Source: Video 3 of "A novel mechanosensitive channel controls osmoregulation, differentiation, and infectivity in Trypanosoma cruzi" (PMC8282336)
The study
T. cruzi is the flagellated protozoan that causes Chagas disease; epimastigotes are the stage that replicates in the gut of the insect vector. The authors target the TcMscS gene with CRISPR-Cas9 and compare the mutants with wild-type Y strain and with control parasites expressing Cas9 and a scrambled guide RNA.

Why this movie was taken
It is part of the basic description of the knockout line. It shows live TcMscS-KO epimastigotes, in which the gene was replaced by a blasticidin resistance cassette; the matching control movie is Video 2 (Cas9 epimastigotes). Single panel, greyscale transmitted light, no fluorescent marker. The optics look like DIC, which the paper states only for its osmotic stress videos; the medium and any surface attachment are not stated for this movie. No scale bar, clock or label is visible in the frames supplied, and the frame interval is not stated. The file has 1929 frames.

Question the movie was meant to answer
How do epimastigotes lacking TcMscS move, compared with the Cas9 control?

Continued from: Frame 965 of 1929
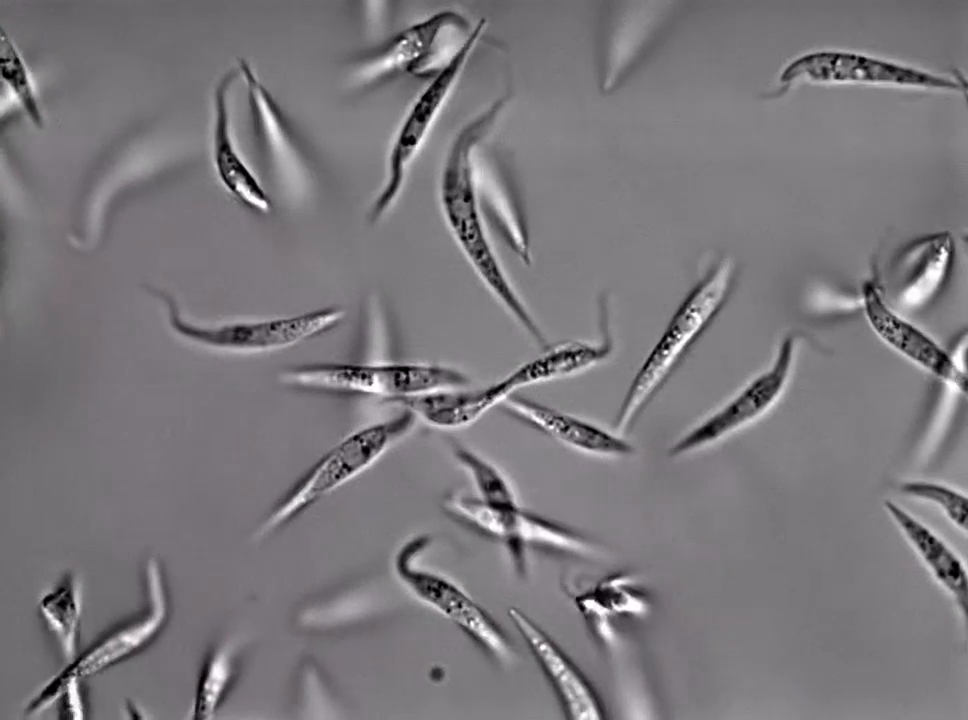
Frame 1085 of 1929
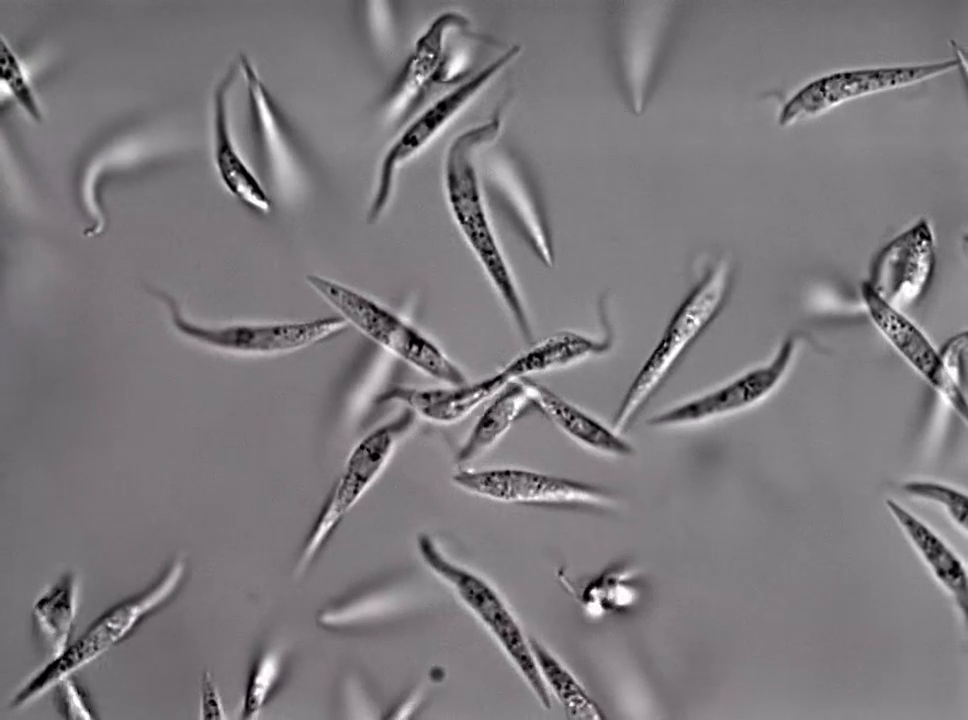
The knockout epimastigotes still make large, fast turns about held anterior ends, after slower rocking. The crossing cell below the central group first wavers and bows its front, then late in the interval throws its rear from pointing down to pointing up beneath the waisted cell. Its narrow end stays in place. The quick swing would fit a strong flagellar stroke, release of a strained anchor, or both.

The hooked long cell keeps its bend while its rear rises, then opens the hook almost straight as its rear drops; the tip hardly moves. This weakens my earlier suggestion that surface contact held the bend itself: the tip is probably anchored, while the part behind it stays free to flex. Dynein activity could drive the opening, with elastic recoil helping.

The group's formerly horizontal cell lifts its rear early, mostly in one step, then holds it over its left neighbour. The waisted cell remains unseparated. There is still little travel, so these turns show force production, not swimming speed.

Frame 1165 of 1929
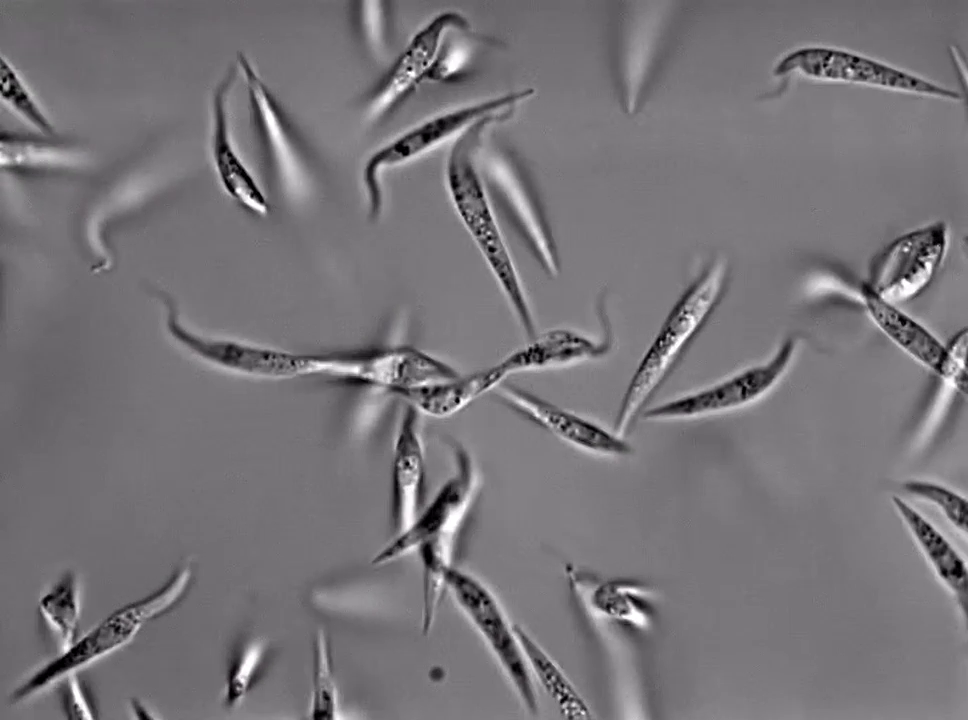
The knockout epimastigotes still generate large body swings, now including a near-simultaneous turn by two neighbours. Below the central group, the cell that had just swung up beneath the waisted cell reverses through well over a right angle, its rear passing right and down to the lower left within about the first half of the interval. It then holds a bent posture. Its flagellar end barely shifts, so passive release of one strained anchor explains this reversal poorly; renewed axonemal bending is more likely. The horizontal neighbour pivots downward with it, perhaps pushed or dragged by its body, while another cell alongside swings its rear the opposite way, arguing against uniform flow.

At the upper side, a cell's front lifts early as its flagellum folds into a hook, suggesting a local bend reorienting a stiffer body. In the group, the cell with the raised rear stays still until late, then drops back over its left neighbour. The waisted cell remains unseparated, and travel is still minimal.

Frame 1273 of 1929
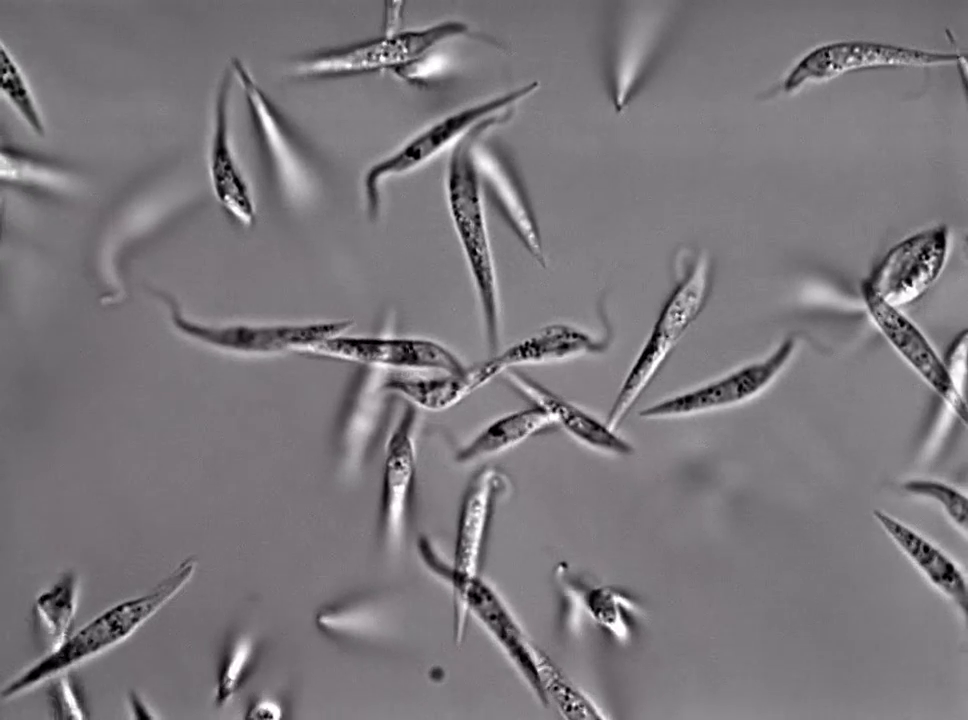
The knockout epimastigotes keep reversing their swings about held anterior ends. Below the central group, the cell that had turned down to the lower left now swings back through well over a right angle, its rear passing below and then up to the right. The swing starts gradually, makes its largest turn near mid-interval, then slows, while the flagellar end barely shifts. Repeated reversals through such a wide arc favour renewed axonemal bending over release of one strained anchor. The crossing neighbour stays almost upright throughout, which weakens my earlier suggestion that this cell's body pushed or dragged it. That neighbour's front shows a curled flagellum late on, though focus may have revealed it.

The group's formerly horizontal cell remains tilted in depth until mid-interval, then lays its body flat and raises its rear toward its left neighbour, its curved front still against the waisted cell. Near the upper edge, another cell swings its rear to horizontal late. The waisted cell remains unseparated, and no second flagellum is clear.

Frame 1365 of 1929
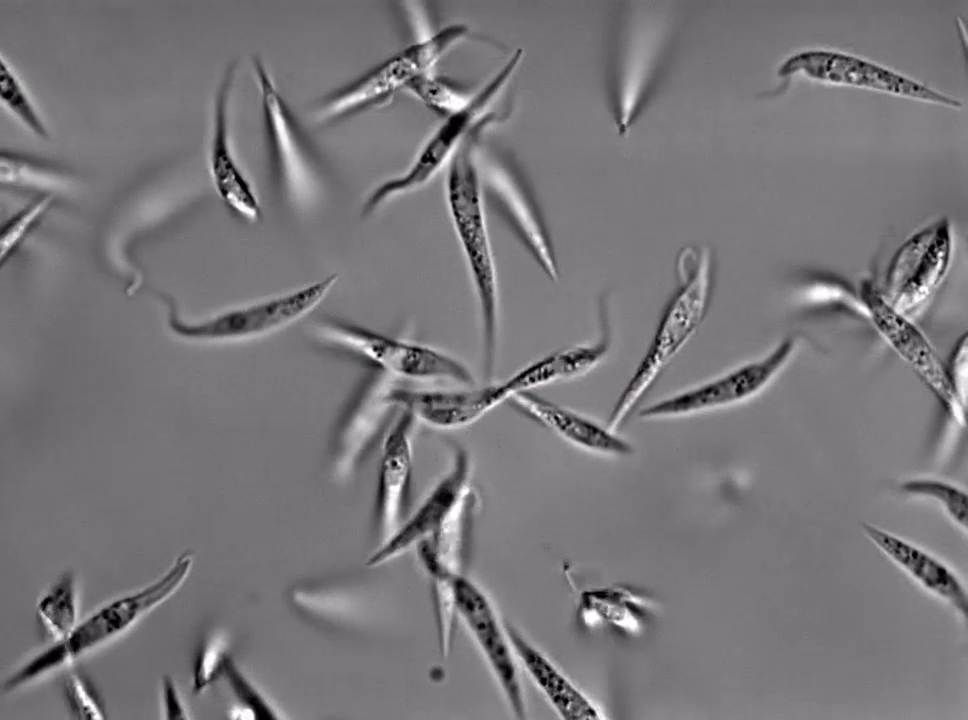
The knockout epimastigotes still alternate between opposed postures around held anterior ends. Below the central group, the cell with the raised rear repeats its earlier clockwise stroke: its rear sweeps to the right, then down to the lower left early in the interval. It then holds a bent posture until a small further swing late on, while its flagellar end stays in nearly the same place. Returning along the same arc suggests that a fixed attachment sets the path and that intermittent axonemal bending drives it. The crossing neighbour again stays upright as this body passes over it, so drag or pushing between them is weak.

The cell left of the group lets its rear sink gradually, then raises it quickly late on about an almost stationary flagellar tip. The upper crossing cell opens its hooked front as its rear rises, fitting flexion between anchor and body. The waisted cell shows no progress toward separation. Travel remains minimal, so a motility defect cannot be separated from tethering.

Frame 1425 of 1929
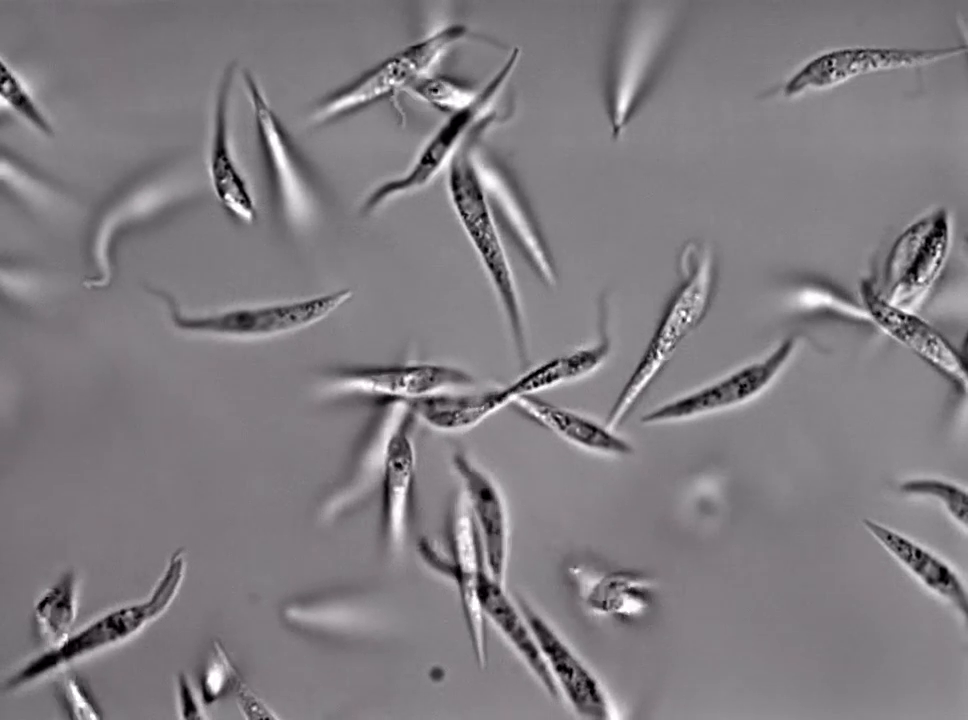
The knockout epimastigotes still alternate between long holds and sudden strokes about held anterior ends. Below the central group, the cell with the bent posture keeps its rear to the lower left for most of the interval. It then swings back late, its rear passing beneath the flagellar end to point nearly straight down, while that end barely shifts. The pause followed by a fast reversal along the same arc fits intermittent axonemal bending against an attachment, perhaps with elastic release.

During this swing, the upright crossing neighbour tilts its rear the same way and the hooked long cell beneath follows, so I was too quick to call drag or pushing weak here; local mechanical coupling is plausible. Elsewhere cells turn in other directions, which still argues against bulk flow. At the upper side, one cell's rear rises gradually about its front, and the group's horizontal cell levels its raised rear. The waisted cell remains unseparated, and there is little travel.

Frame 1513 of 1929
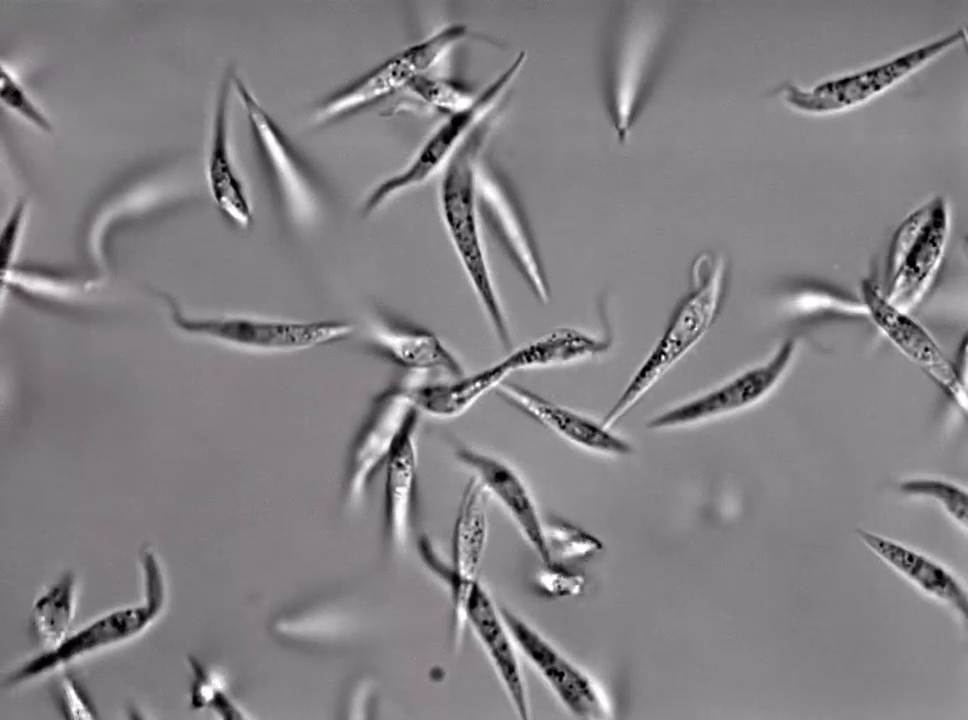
The knockout line still shows pivoting rather than travel, now in a compact pair as well. To the right of the anchored cell, a tumbling object keeps its place early, then flips in the second half so that its bodies point toward the group instead of away from it. It resolves into two slender cells with separate tapered rears, and a curled flagellum loops between their broad, flagellar ends. Those ends stay in nearly the same small region throughout the flip, so the bodies turned about a held or shared flagellar anchor. Entangled or touching flagella would explain the pairing better than daughters joined at their posterior ends. The speed of the flip fits an active stroke, though release of a strained anchor could help.

Beside it, the anchored cell swings its rear up to the waisted cell's neighbour by mid-interval, reverses to the lower left, then returns to the lower right, its flagellar end barely shifting. The crossing neighbour stays nearly upright, so the coupling I proposed is inconsistent at best. The group's horizontal cell flattens, then tips steeply in depth. The waisted cell remains unseparated.

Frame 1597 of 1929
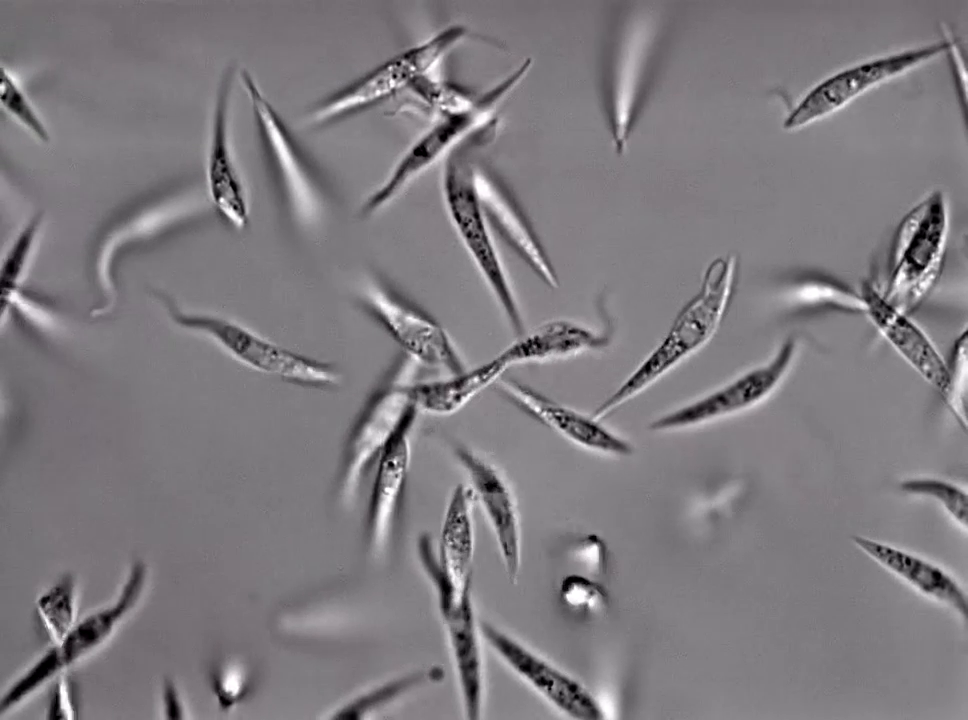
The knockout epimastigotes keep pivoting in place, and the compact pair does so too. That pair keeps its general posture for most of the interval, a curved flagellum still looping between its flagellar ends, then its members tip toward end-on late while remaining close together. Neither the loop nor the separate rears suggests late cytokinesis, so entangled or touching flagella remain the better guess.

Beside the pair, the anchored cell strokes repeatedly. Its rear drops early, comes partway up, drops and rises twice more, sweeps past its starting angle, then falls quickly at the end. Its flagellar end barely moves, so the attachment still sets the arc, while the quick, unequal reversals point to renewed axonemal bending rather than one elastic release. The central group's tilted cell first lays its body flat, then raises its rear, and its left neighbour drops its own rear late. These movements do not share one direction or timing, which argues against bulk flow. Near the upper side, another cell's forward hook loosens late, showing reversible flagellar bending. The waisted cell remains unseparated.

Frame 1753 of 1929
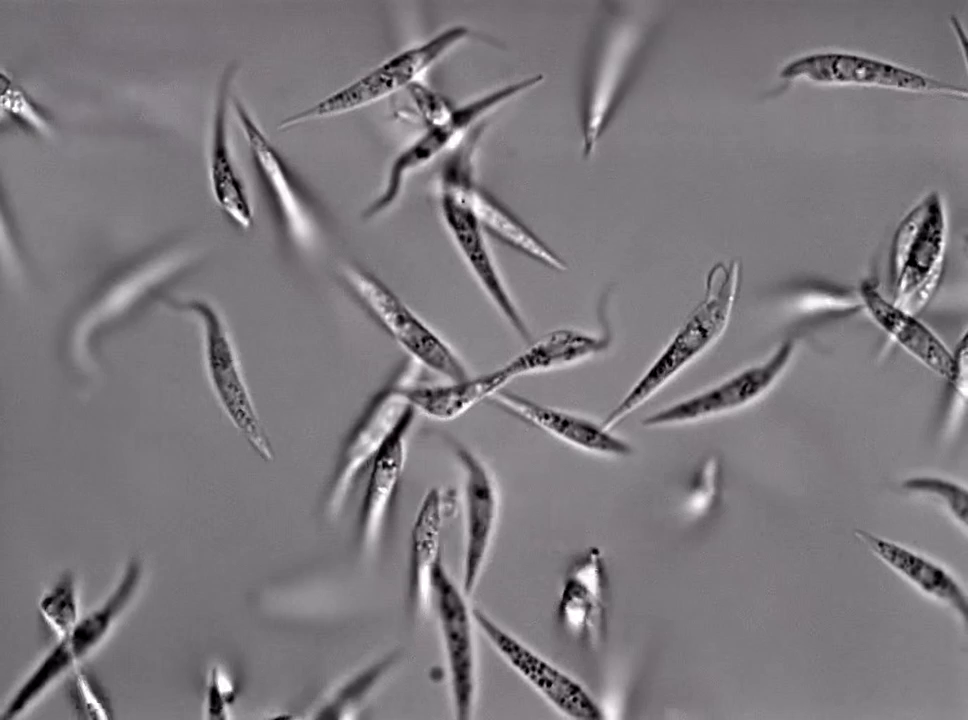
The knockout epimastigotes still alternate holds with rapid swings about held anterior ends, and a flagellum with no fixed tip is also bending. Beside the central group, a steeply tipped cell curls its extended flagellum into a hook by mid-interval, opens it sideways, then brings it back down. Its tip sweeps through the medium, so axonemal bending probably drives this rather than recoil from an anchor.

The cell left of the group lifts its rear nearly to horizontal, holds, then drops it through a large angle while its flagellar tip scarcely shifts. Below the group, the anchored cell rocks through several strokes: its rear slides in steps to the lower left, snaps back to the right within a short time near mid-interval, then falls and rises again, reaching almost horizontal before it ends pointing down. The fast return and the many reversals favour renewed axonemal bending, though elastic recoil may add to the snap.

The compact pair tumbles about nearly still flagellar ends, its members looking alternately merged and apart, so whether they are joined remains open. Two cells at the field edge swing further into view, then leave, by pivoting or swimming. The waisted cell remains unseparated.

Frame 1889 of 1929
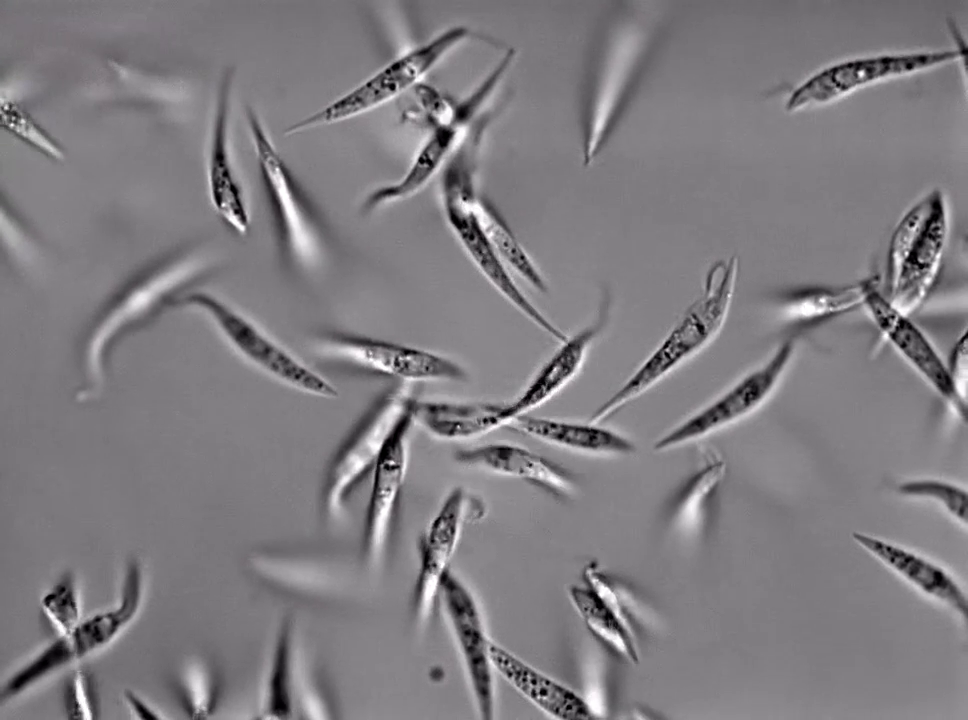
The knockout epimastigotes still swing about held flagellar ends. The anchored cell below the central group lifts its rear quickly from straight down to the lower right, then rocks down, up and down again before raising it almost to horizontal, its flagellar end nearly fixed. Unequal reversals again fit intermittent axonemal bending. The cell left of the group raises its rear and later lowers it partway.

The waisted cell flexes again, and more strongly: the lobe bearing the clear flagellum starts to turn more steeply early in the interval, and the waist becomes an angled, crossing-like junction. The tapered rear of the long cell above swings down to the base of that flagellum during the same interval, so contact may be helping to move the lobe. A flexible bridge between daughters could hinge this way, but overlapping cells or one bent, twisted cell explain it as well, and no separation is seen.

The compact pair tumbles and resolves into two bodies lying side by side, their tapered, probably posterior ends apart and a curled flagellum at the opposite, nearly stationary end. This again favours entangled or touching flagella over posteriorly joined daughters. Overall travel stays minimal, so tethering still hides swimming speed.

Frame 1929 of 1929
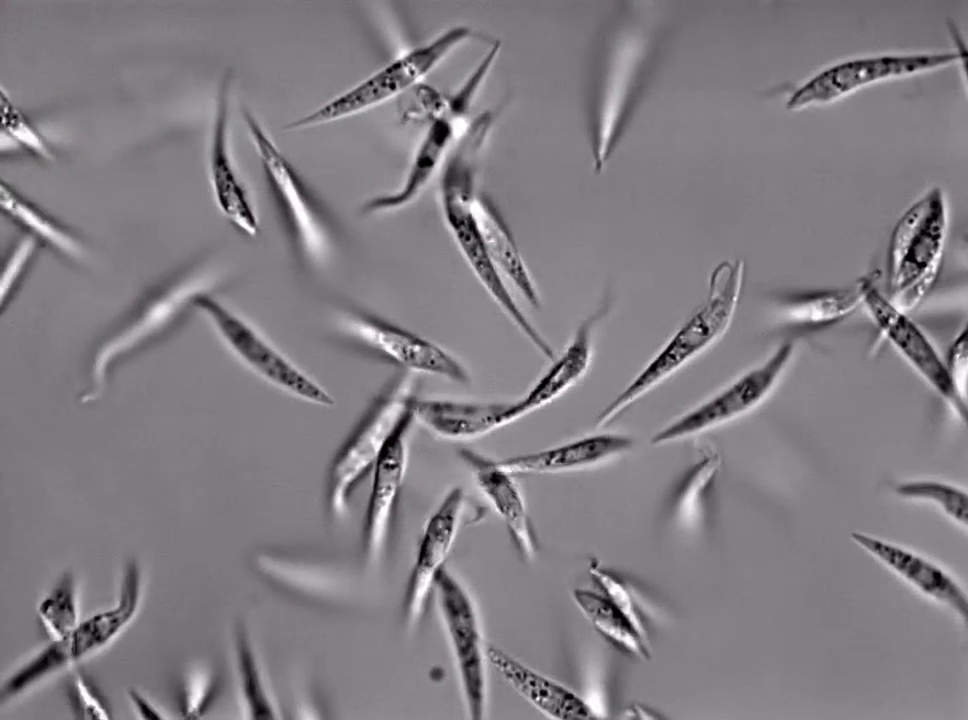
The knockout epimastigotes end the movie still alternating strokes and holds about anchored flagellar ends. The anchored cell below the central group drops its rear from near-horizontal to straight down early, holds, swings back up to the right by about two-thirds of the interval, then drops it partway at the end, its flagellar end barely moving. These reversals again suggest intermittent axonemal bending.

Its neighbour turns about its far end, and its narrow end slips clear of the waisted cell early, so that contact was overlap and added to the crossing-like junction I described last time. The waisted cell's flagellated lobe flattens and steepens twice while its other lobe stays put, so the junction flexes reversibly. Late division or two overlapping cells remain possible, but division was never seen.

Cells newly visible at the field edge may have swum or pivoted in. TcMscS loss therefore leaves flagellar force generation working, but whether it slows swimming needs tracking of free cells against the Cas9 control.

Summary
Epimastigotes move by bending an axonemal flagellum that emerges near the front and pulls on a body stiffened by subpellicular microtubules. Over frames 1–1929 (no known time scale), the TcMscS-knockout cells kept this slender shape and kept producing force. Most of it swung the body about a nearly fixed flagellar end, in strokes separated by holds. Below the central group, one cell turned through more than a right angle by frame 293, then reversed repeatedly along one arc up to 1929. The upper crossing cell's narrow tip is in almost the same place in frames 1, 445, 965, 1425 and 1929, while its body points in different directions. Flagellar hooks formed and opened (213–445, 965–1085), and an untethered flagellum curled and swept (1753). Neighbours differed in timing and direction, which argues against flow. I infer intermittent axonemal bending against an attachment, perhaps with elastic recoil. No clear free swimming was followed: a compact pair that seemed to shift (1425–1513) turned about its held flagellar ends, and other arrivals and departures were at the field edge.

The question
This movie with its control answers the question partly. Epimastigotes lacking TcMscS are motile: they bend their flagella, turn rapidly and reverse (213–445, 1085–1273, 1753), but mostly pivot in place. In Video 2 several Cas9 cells are also held by their flagella, some to a clump of particles, so tethering is not peculiar to the knockout. The Cas9 cells move far more per file frame: after four frames the image detail correlates at about 0.38 with itself, against 0.82 in the knockout, and bodies reorient visibly at that step. The knockout cells therefore look more sluggish, provided both files were recorded and played at the same rate, which is not stated. The Cas9 field is also more crowded. With one field each and few untethered cells, swimming speed is not measured and cause is not shown. In another study, free epimastigotes beat at about 10–15 Hz and alternate persistent runs with tumbling [PMC4636178]; without a time scale these movies cannot be set against that.

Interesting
1. Flagella look shorter in the knockout. In a handful of clear cells the visible thin anterior part is about half a body length, against roughly a body length or more in Cas9 cells, with similar body sizes. Shorter flagella would give less thrust, but depth, growth phase and hidden attached parts could contribute. Low to moderate confidence. Test: label an axonemal protein and measure flagella and beat frequency in knockout, Cas9 and add-back lines at matched density.

2. Several flagellar tips hold position while the bodies swing, in both lines. This could be adhesion like that in the vector's hindgut, or nonspecific sticking. I am fairly confident of the anchoring, not of its cause. More knockout cells are in view at frame 1929 than at frame 1, and the held tips stay in place, so stage drift is unlikely; cells probably swim or settle in and some are retained. Test: image the contact plane, compare coated with non-adhesive glass, and track arrivals and attachment times in three dimensions.

3. The waisted "cell" flexes at its junction several times (near 125, 1005–1085, 1370–1590 and 1777–1929) without separating. It could be daughters joined at their posterior ends, overlapping cells, or one bent, twisted cell, since its whole length is within that of a long neighbour. Low confidence. Test: longer imaging with membrane, DNA and flagellar labels.

